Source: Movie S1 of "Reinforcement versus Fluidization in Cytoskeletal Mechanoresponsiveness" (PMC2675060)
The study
The authors plate isolated human airway smooth muscle cells sparsely on collagen-coated polyacrylamide gels containing fluorescent beads. They stretch the cells by pressing a punch into the gel, and calculate from bead displacements the forces each cell exerts on the gel (traction microscopy).

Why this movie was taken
It is the basic case, one cell given a single brief stretch, equal in all in-plane directions (biaxial), by a ring-shaped punch that is then lifted. No drug is mentioned. The text describes a 4 s stretch-unstretch; the caption places it between 5.6 and 15.6 s. The amplitude is not given for the movie (probably 10%). This is a computed map, not a direct image of the cell. Colour is traction (force per area, 0 to 600 Pa); small arrows presumably show its direction. The white line is the cell outline, traced by hand from a phase contrast image at the start. The inset plots contractile moment (pNm), a single measure of the cell's contractile strength, against time. Axes are in µm. The printed clock runs from 0.1 to 1001.7 s, with about 23 distinct, unevenly spaced time points.

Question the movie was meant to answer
How, if at all, do a cell's traction forces change in space and time around a single brief uniform stretch?

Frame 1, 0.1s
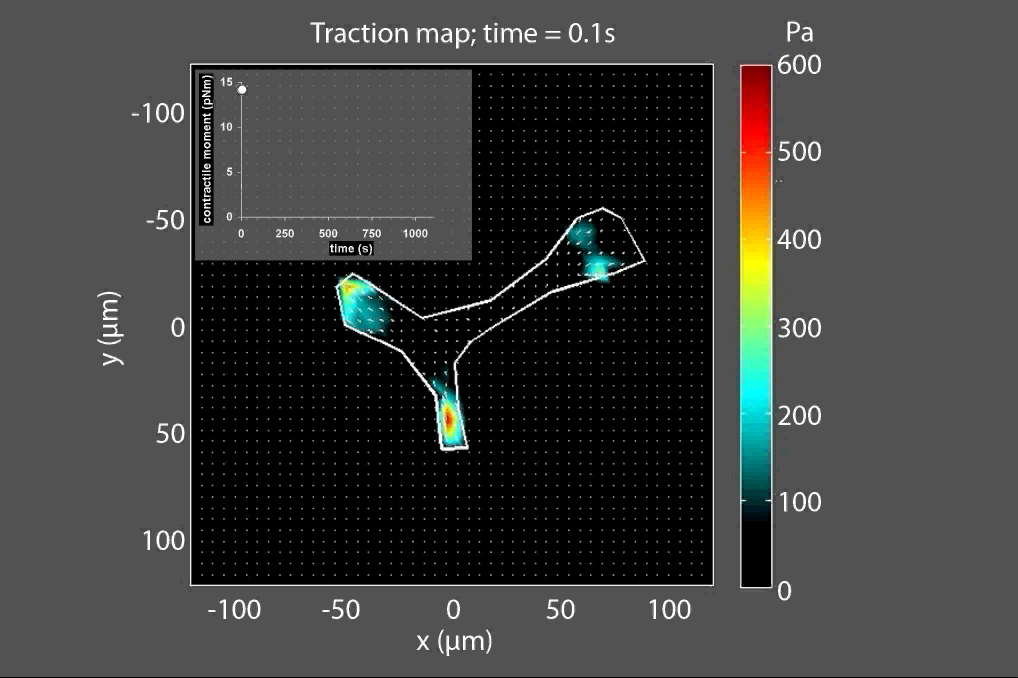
An isolated airway smooth muscle cell is pulling steadily on its gel before any stretch. In such cells, myosin II motors, switched on by phosphorylation of their light chains, draw actin filaments past each other. Stress fibres carry the tension to focal adhesions, where integrins grip the collagen. With no neighbours, the gel must balance all of the cell's pull, so the traction map reads its internal tension from outside.

This cell has spread into three arms, and its strongest tractions sit toward their ends. They peak above 500 Pa in the short narrow arm, reach about 400 Pa at the outer corner of the broad arm, and are mostly 100 to 250 Pa in the long arm. The junction of the arms stays below about 100 Pa, as expected if tension passes through the cell body and is handed to the gel at peripheral adhesions, probably pulling inward. The contractile moment is about 14 pNm, the baseline tone.

The coming stretch will strain cytoskeleton and adhesions in all in-plane directions. The cell could recoil elastically to the same tension, reinforce and pull harder, or soften as crossbridges and actin crosslinks are disrupted, then perhaps recover. A single time point cannot show how steady the baseline is.

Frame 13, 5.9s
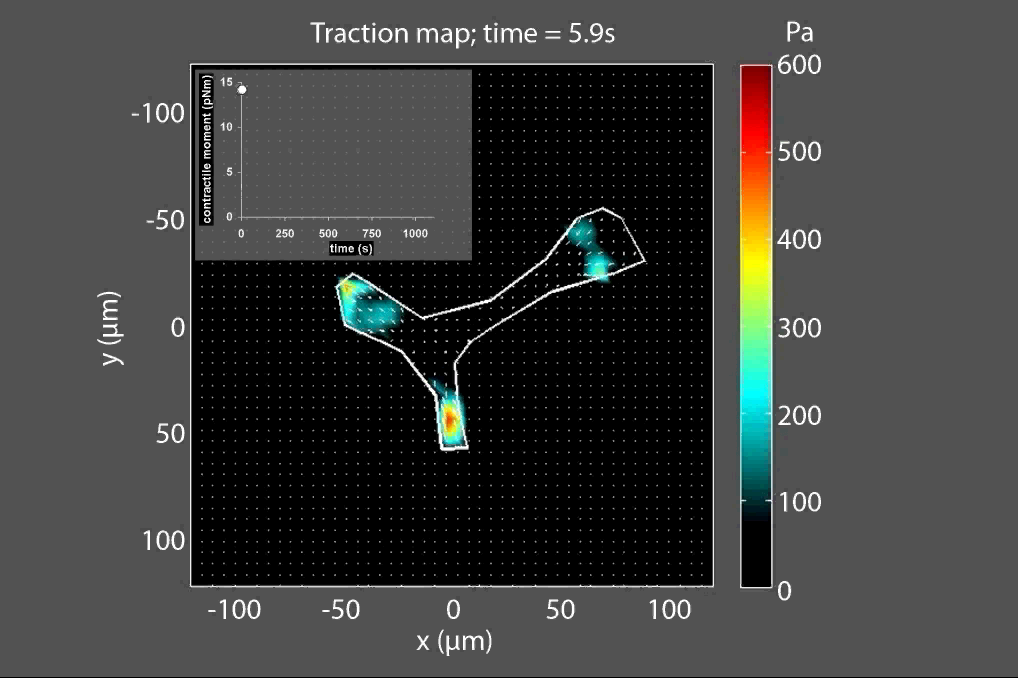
The cell is holding its tone: over about 6 s all three arms keep pulling at the same sites, and the traction summed over each arm stays within about 6% of its first value. The inset gains no separate reading here, so the steadiness rests on the maps and not on a second value of the contractile moment. The peak in the short arm eases slightly, to just under 500 Pa, and the weaker traction in the broad arm is redistributed a little toward the cell body. These shifts are small enough to be measurement noise or local tension fluctuations, so they give a rough scale for judging later changes.

Steadiness fits what is known of such cells: individual crossbridges attach and detach all the time, but large numbers of them average to a constant force, while focal adhesions usually turn over in minutes. The caption starts the stretch at 5.6 s, slightly before this clock reading, but with traction this little changed, this is probably the last baseline map. It answers the earlier doubt about steadiness only for these few seconds, and says nothing yet about the response to stretch.

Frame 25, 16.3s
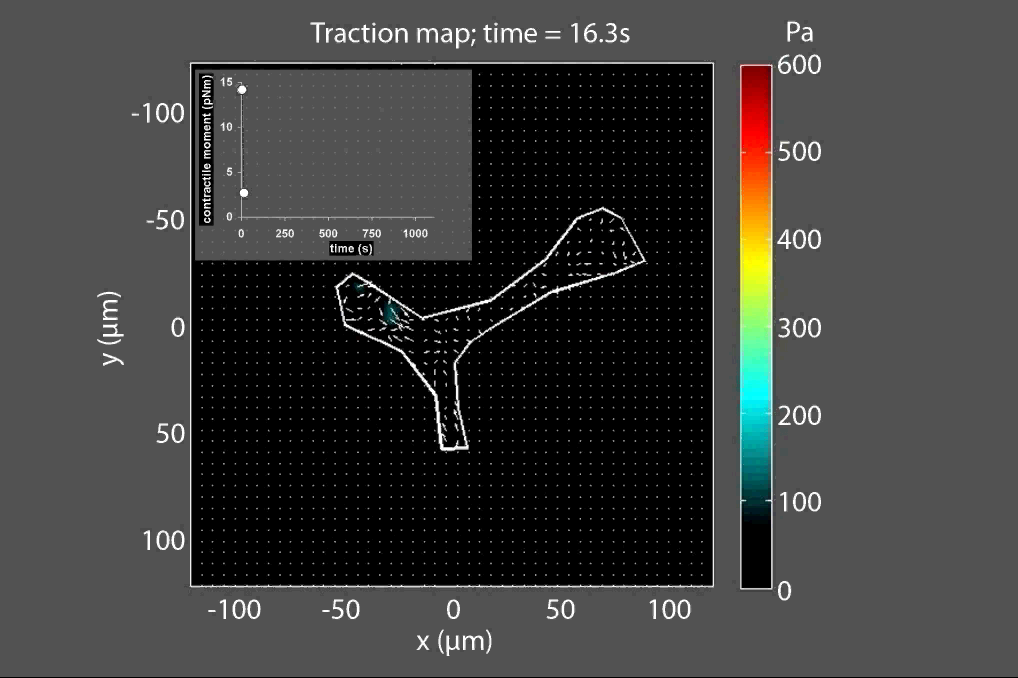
The cell has lost most of its tension within a single stretch and release. Its contractile moment falls from about 14 to just under 3 pNm, roughly an 80% drop and far beyond the baseline fluctuation. Traction drops below about 100 Pa in the short and long arms, leaving only weak patches slightly above that in the broad arm, the larger one nearer the cell body. The longer arrows are probably rescaled, since the mapped stress is low.

By the caption, the gel was released less than a second earlier, so simple elastic recoil and immediate reinforcement no longer fit. Stretch probably pulled myosin crossbridges off actin and broke or lengthened actin filaments and crosslinks, leaving stress fibres slack; such softening is called fluidization. Loss in all arms favours a cell-wide cytoskeletal failure over one adhesion letting go, but widespread slippage remains possible, and the outline, drawn beforehand, cannot show retraction. Traction returning at the old sites would argue against detachment.

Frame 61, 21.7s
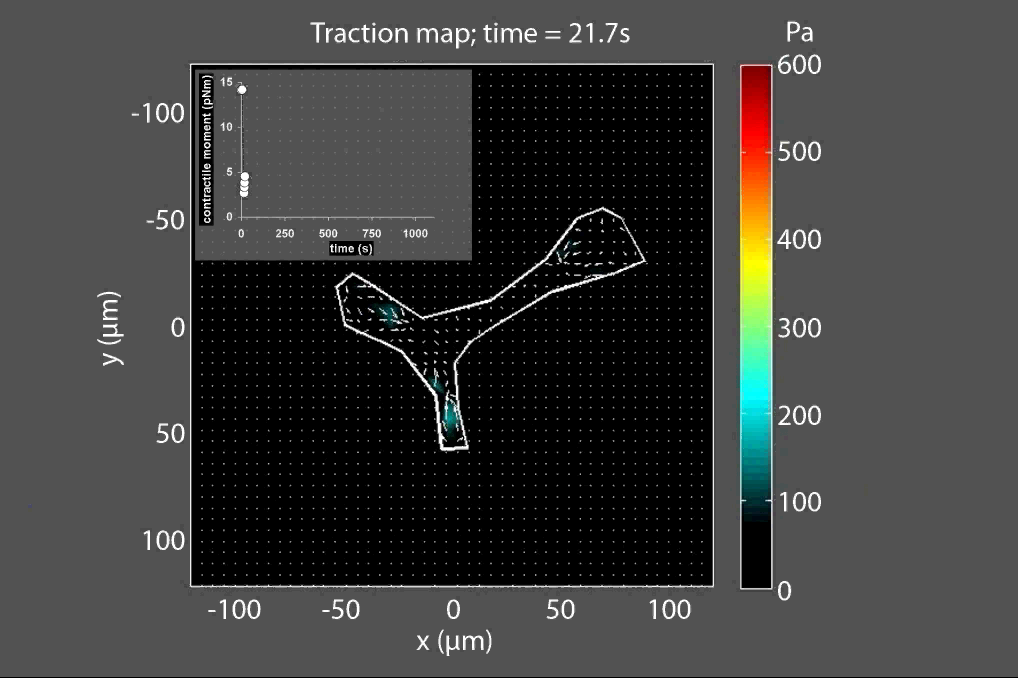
The cell has begun to rebuild tension within seconds of the stretch. Its contractile moment climbs at every reading, from just under 3 to about 4.6 pNm in 5.4 s, so it has regained about a third of its baseline. The clearest gain is in the short arm, where traction reappears and reaches about 150 Pa. Local traction in the broad arm fluctuates without a lasting gain, and the long arm shows only a faint patch, so recovery is uneven.

Myosin heads can rebind actin in well under a second, so this slower climb probably reflects motors taking up slack while broken filaments and crosslinks reform, often called resolidification. Passive viscoelastic recoil could contribute, and force alone cannot separate the two. Renewed pull in the short arm means some adhesions there still grip the gel, which weakens wholesale detachment as the explanation, though partial slippage elsewhere remains possible.

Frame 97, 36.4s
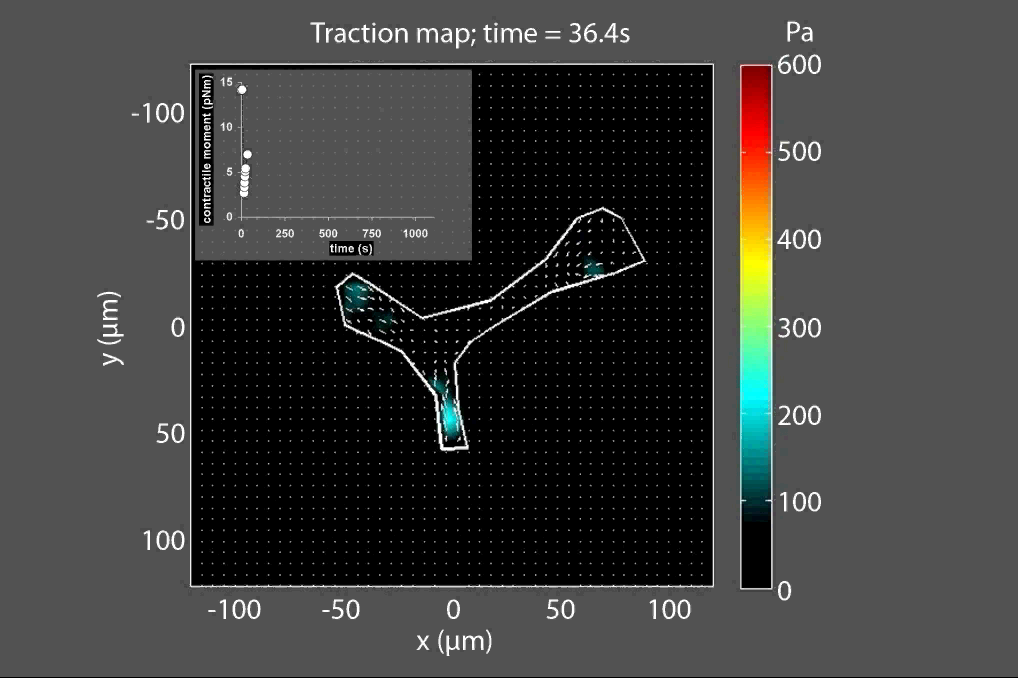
The cell keeps rebuilding tension, now in all three arms, and has regained about half its baseline about 20 s after release. Its contractile moment rises from about 4.6 to 7 pNm in 14.7 s, slower than the first recovery (about 0.16 versus 0.33 pNm per second). The short arm still leads, peaking near 240 Pa after a brief dip. In the broad arm, the strongest pull moves from near the cell body back to the outer end. The long arm regains faint pull at both of its former sites by 25.7 s and holds a weak patch of about 115 Pa at the one that was stronger before stretch.

Pull returning to sites in every arm that were strong before stretch suggests that adhesions there survived and the internal actomyosin link was what failed. Slowing suggests fast steps such as crossbridge rebinding came first, with slower actin and crosslink repair probably limiting now. Passive viscoelastic recovery would also decelerate, so the time course alone cannot exclude it.

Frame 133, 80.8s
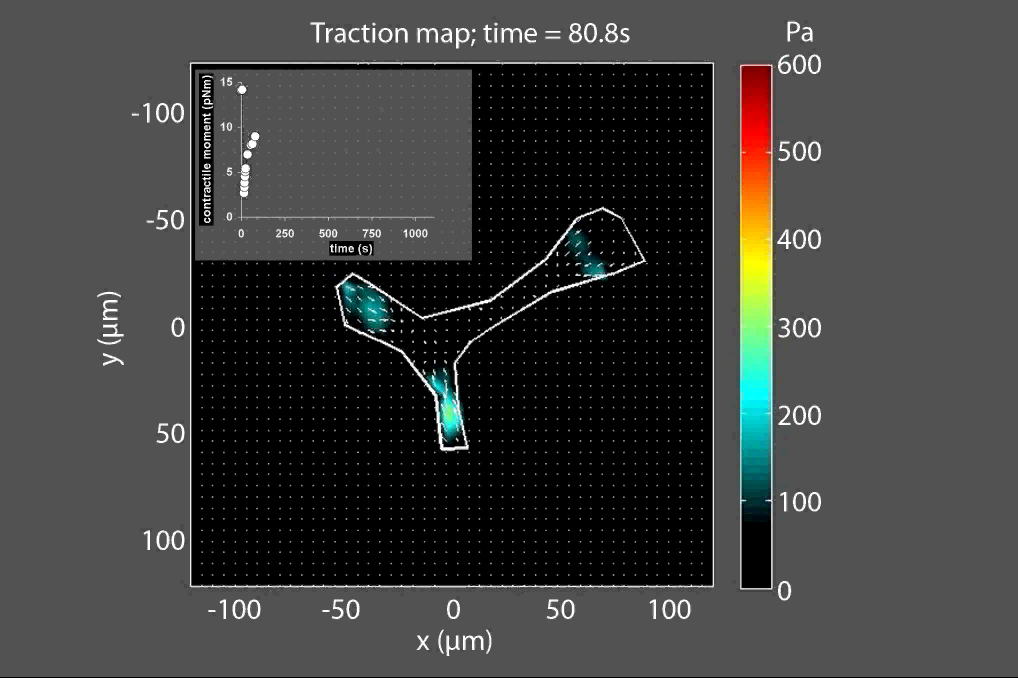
The cell is still rebuilding tension, but far more slowly: its contractile moment rises from about 7 to 9 pNm in 44 s, roughly 0.045 pNm per second, reaching nearly two thirds of baseline about 65 s after release. The fraction of missing tension regained per second has also fallen, so one process relaxing at a fixed rate back to the old tone fits poorly. Actin regrowth, crosslink repair and motor realignment on different timescales could explain this, as could settling toward a lower tone.

All three arms share the gain. The short arm peaks near 300 Pa, a little over half its original peak, and the long arm now pulls through a band across it. In the broad arm, the outer corner keeps the pull it regained, at about 150 to 200 Pa, while the region nearer the cell body strengthens at each reading until it matches the corner. The inner stress fibres are therefore probably rejoining after the outer ones, and adhesions at both places still grip. The corner is still well below its former 400 Pa, so some slippage there remains possible.

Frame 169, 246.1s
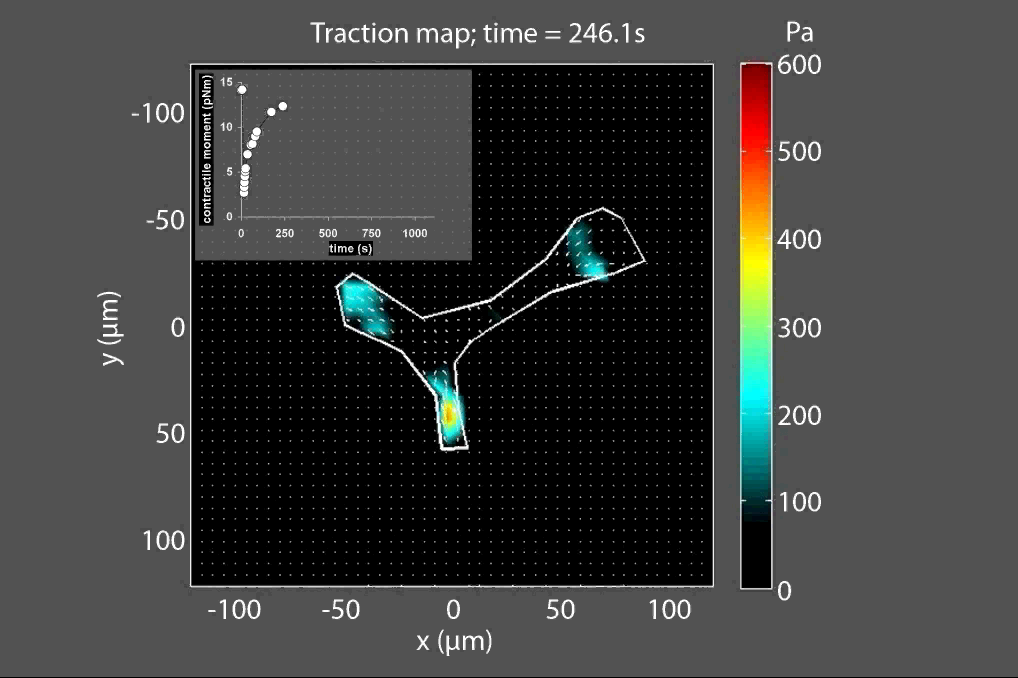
The cell has now restored most of its tone, reaching about 12.3 pNm, nearly 90% of baseline, almost 4 minutes after release. Most of the gain came by 173 s (about 11.7 pNm); the climb then slowed to roughly 0.01 pNm per second. Deforming the gel this far again takes work, so myosin pulling through a reconnected actin network is more likely than passive recoil alone, though force maps cannot prove it. The slowing suggests motors nearing balance with gel resistance, or slow late repair.

The arms recover unevenly. The short arm's peak has levelled off just above 400 Pa, below its original, but its traction has spread along the arm and its summed pull is back to the pre-stretch amount. The long arm's band peaks near 250 Pa and carries about 90% of its former pull. The broad arm has regained only about 80%: it pulls at about 200 to 250 Pa, with its strongest traction toward the outer end by 246 s, which suggests the outer-corner adhesions still hold. That corner remains clearly short of its former 400 Pa, so incomplete stress-fibre repair or partial adhesion loss there remains possible.

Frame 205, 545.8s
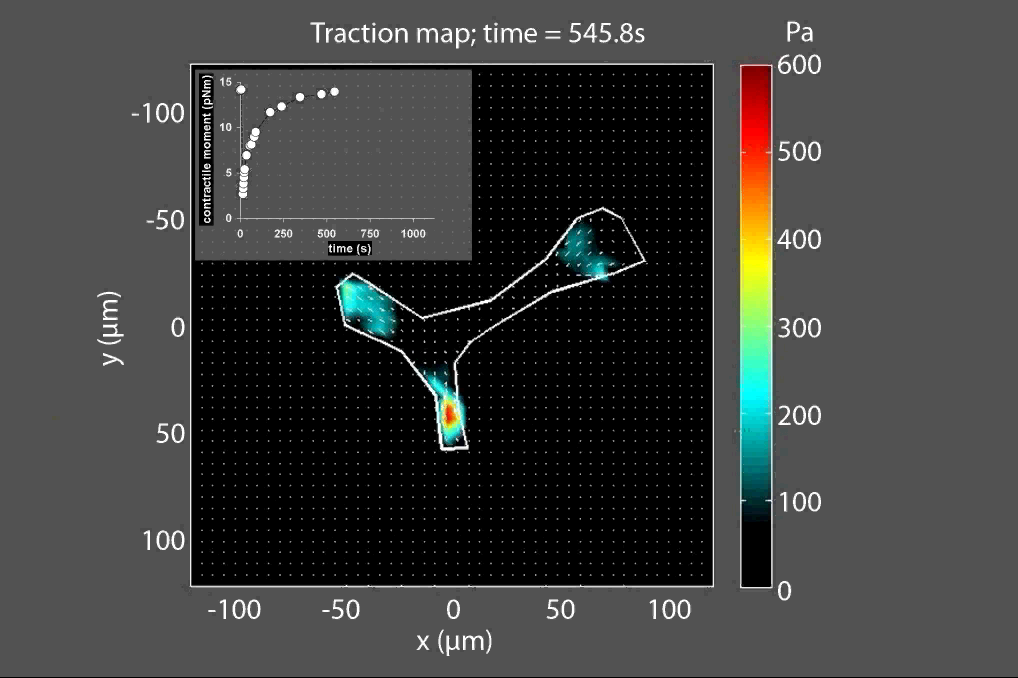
The cell has returned almost to its original tone about 9 minutes after release, and it is settling there without overshoot. Its contractile moment climbs from about 12.3 to 13.3 pNm by 346 s, then only to about 14 by 546 s, close to the 14.2 pNm baseline. This argues against settling at a markedly lower tone, and no net reinforcement has appeared. Probably the actin network that transmits myosin's force has been rebuilt, with myosin activation ending near where it started, though the map reports neither.

All three arms again carry about the load they carried before stretch. The short arm's peak rises, dips and then passes 500 Pa, matching its original strength, so its earlier levelling off was only a pause. The long arm has regained its former summed pull, with a peak near 250 Pa. The broad arm's outer corner strengthens to nearly 300 Pa by 346 s, then holds, which supports surviving adhesions there. It is still short of 400 Pa, and the arm makes up the difference with pull spread nearer the cell body, perhaps because stress fibres reconnected along slightly different paths.

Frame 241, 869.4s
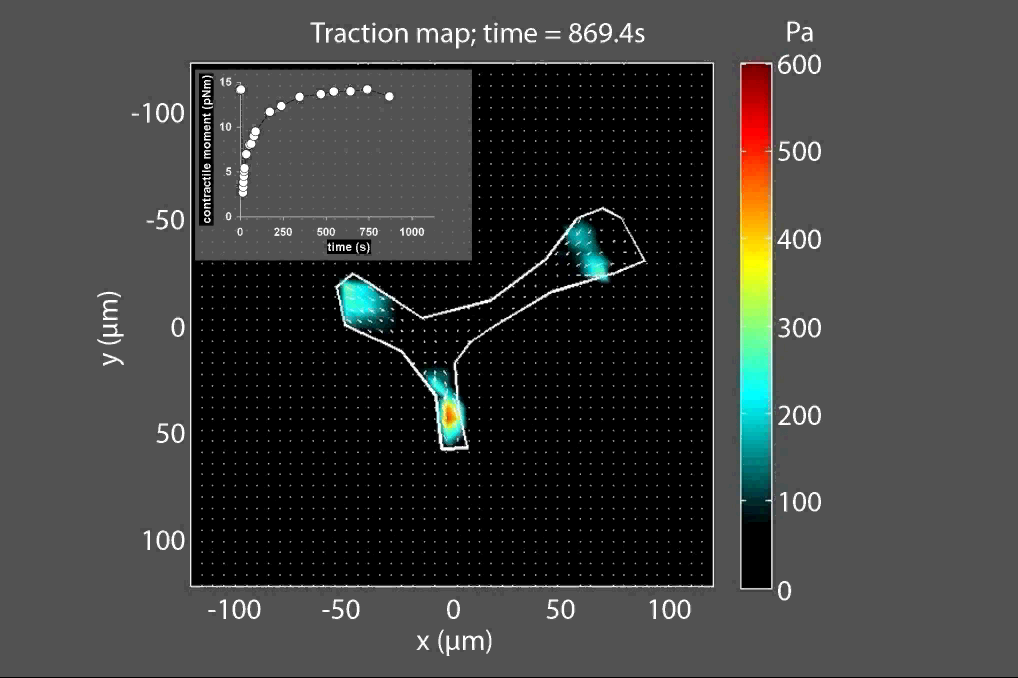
The cell has stopped recovering and is holding a plateau near its original tone. Its contractile moment stays at about 14 pNm, touches 14.2 at 740 s, and reads about 13.4 at 869 s. This last dip of about 5% is a single reading, so it could be ordinary fluctuation or measurement error. With no overshoot some 14 minutes after release, the brief stretch has left no sign of lasting reinforcement.

Within that steady total, local pull still varies. The short arm's peak falls to about 330 Pa as traction spreads along the arm, then returns to roughly 450 Pa, yet its summed pull changes by less than 10%. Stress fibres may be sharing load among nearby adhesions, but errors in bead tracking could look similar. The earlier "pause" in this arm may therefore have been just such variation. The broad arm pulls more evenly, at about 200 to 280 Pa, and its outer corner still has not regained 400 Pa. By 869 s it has lost some of its pull near the cell body, about 8% of the arm's total, which accompanies the dip in the moment. The long arm carries slightly more than it did before stretch.

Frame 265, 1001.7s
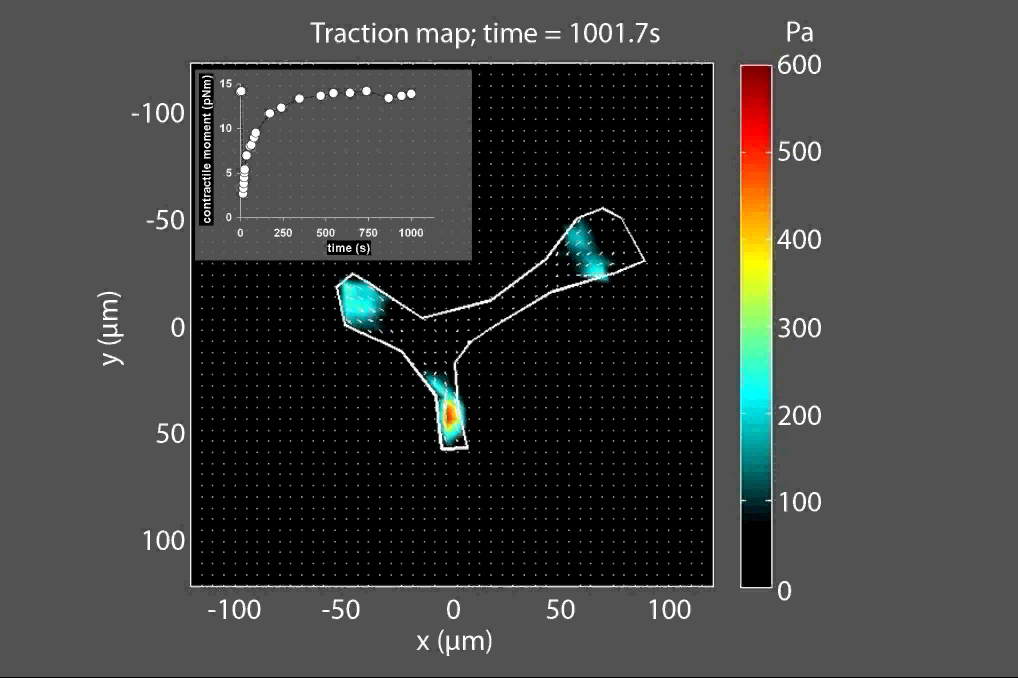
The cell is still holding its recovered tone about 16 minutes after release. Its contractile moment creeps up from about 13.4 to 13.9 pNm, within a few percent of the 14.2 pNm baseline, so the previous dip is not the start of a decline in total tone.

The balance between arms is still shifting slightly. The short arm peaks near 480 Pa and the long arm keeps its weaker band, both carrying about 10% more than before stretch. The broad arm continues to lose pull near the cell body: its traction contracts toward the outer end and its total falls to about 85% of the pre-stretch value. The outer corner holds near 260 Pa, well below its original 400 Pa. The cell may be unloading the inner stress fibres of this arm while the others bear more, although the change is only a few times the difference between the two baseline maps, and slow drift unrelated to stretch could explain it.

Overall, this cell lost tension within seconds and rebuilt it over minutes without lasting reinforcement. That fits reversible fluidization of the actomyosin network with most adhesions surviving, but traction alone cannot separate crossbridge detachment from actin or crosslink disruption.

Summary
A lone airway smooth muscle cell holds tension because myosin II pulls on actin stress fibres anchored to the gel through adhesions. Before stretch, the cell pulled mainly near the ends of its three arms, with a contractile moment of about 14 pNm; the traction in each arm changed by only about 6% from 0.1 to 5.9 s. By 16.3 s, just after stretch and release, the moment was about 2.6 pNm, roughly 80% lower, and traction had collapsed in every arm. Recovery had begun by 21.7 s (about 4.6 pNm), reached half of baseline at 36 s and nearly 90% at 246 s, and approached 14 pNm by 546 s. The cell then held 13.4 to 14.2 pNm until 1001.7 s, without clear overshoot. Traction returned largely to its old sites, so most adhesions probably survived while the internal actomyosin network failed and was rebuilt. In bladder smooth muscle cells given a similar stretch, F-actin falls by about half at once and recovers within 5 minutes (PMC2917357), so actin disassembly is a plausible part of this, alongside crossbridge detachment; the movie shows neither molecule.

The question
One brief uniform stretch abolished most of this cell's traction, and the cell then rebuilt it, quickly at first and slowly over about 9 minutes. The movie answers this clearly for this cell's total force: compare 0.1 and 5.9 s with 16.3 s, then 80.8, 545.8 and 1001.7 s. In space, all arms lost and regained pull; the short arm led, regaining its full summed pull by 246 s when the broad arm had about 80%, and the broad arm's outer corner stayed weaker. The answer about cause is only partial. No map shows the cell during stretch, the inset plots one baseline moment, there is no unstretched control or repeat, and the fixed outline would hide retraction. No lasting reinforcement appeared. In the companion movie of another cell given a non-uniform stretch, traction fell less and by 611 s peaked above its starting level, so overshoot is something these maps can show.

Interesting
First, total tone recovered better than its pattern: the broad arm's outer corner fell from about 400 Pa to about 250–290 Pa, and after 740 s the arm lost pull near the cell body, ending near 85% of its original total while the other arms carried about 10% more. The cell may regulate total tension while sharing it differently between stress fibres. Confidence is moderate to low, because slow drift could do this; image labelled actin and paxillin alongside unstretched controls.

Second, the fraction of missing tension regained per second fell from roughly 0.03 to below 0.01 by about 80 s, then stayed between about 0.004 and 0.012 until 346 s. A fast step followed by one slower process with a time constant of two to three minutes would fit, as would a broad range of timescales. I am fairly sure of the slowing but not its cause; sample densely and compare myosin inhibition with blocked actin polymerization.

Third, the short arm, the most strongly loaded, fell below 100 Pa yet recovered first: by 36 s it had about a third of its summed pull when the others had about a tenth. High tension may make stress fibres vulnerable while large adhesions speed reconnection. Confidence is low, from one cell, and because weak traction is not displayed; test many cells, or cells on patterned three-arm shapes, relating local pre-stress and adhesion size to loss and recovery.

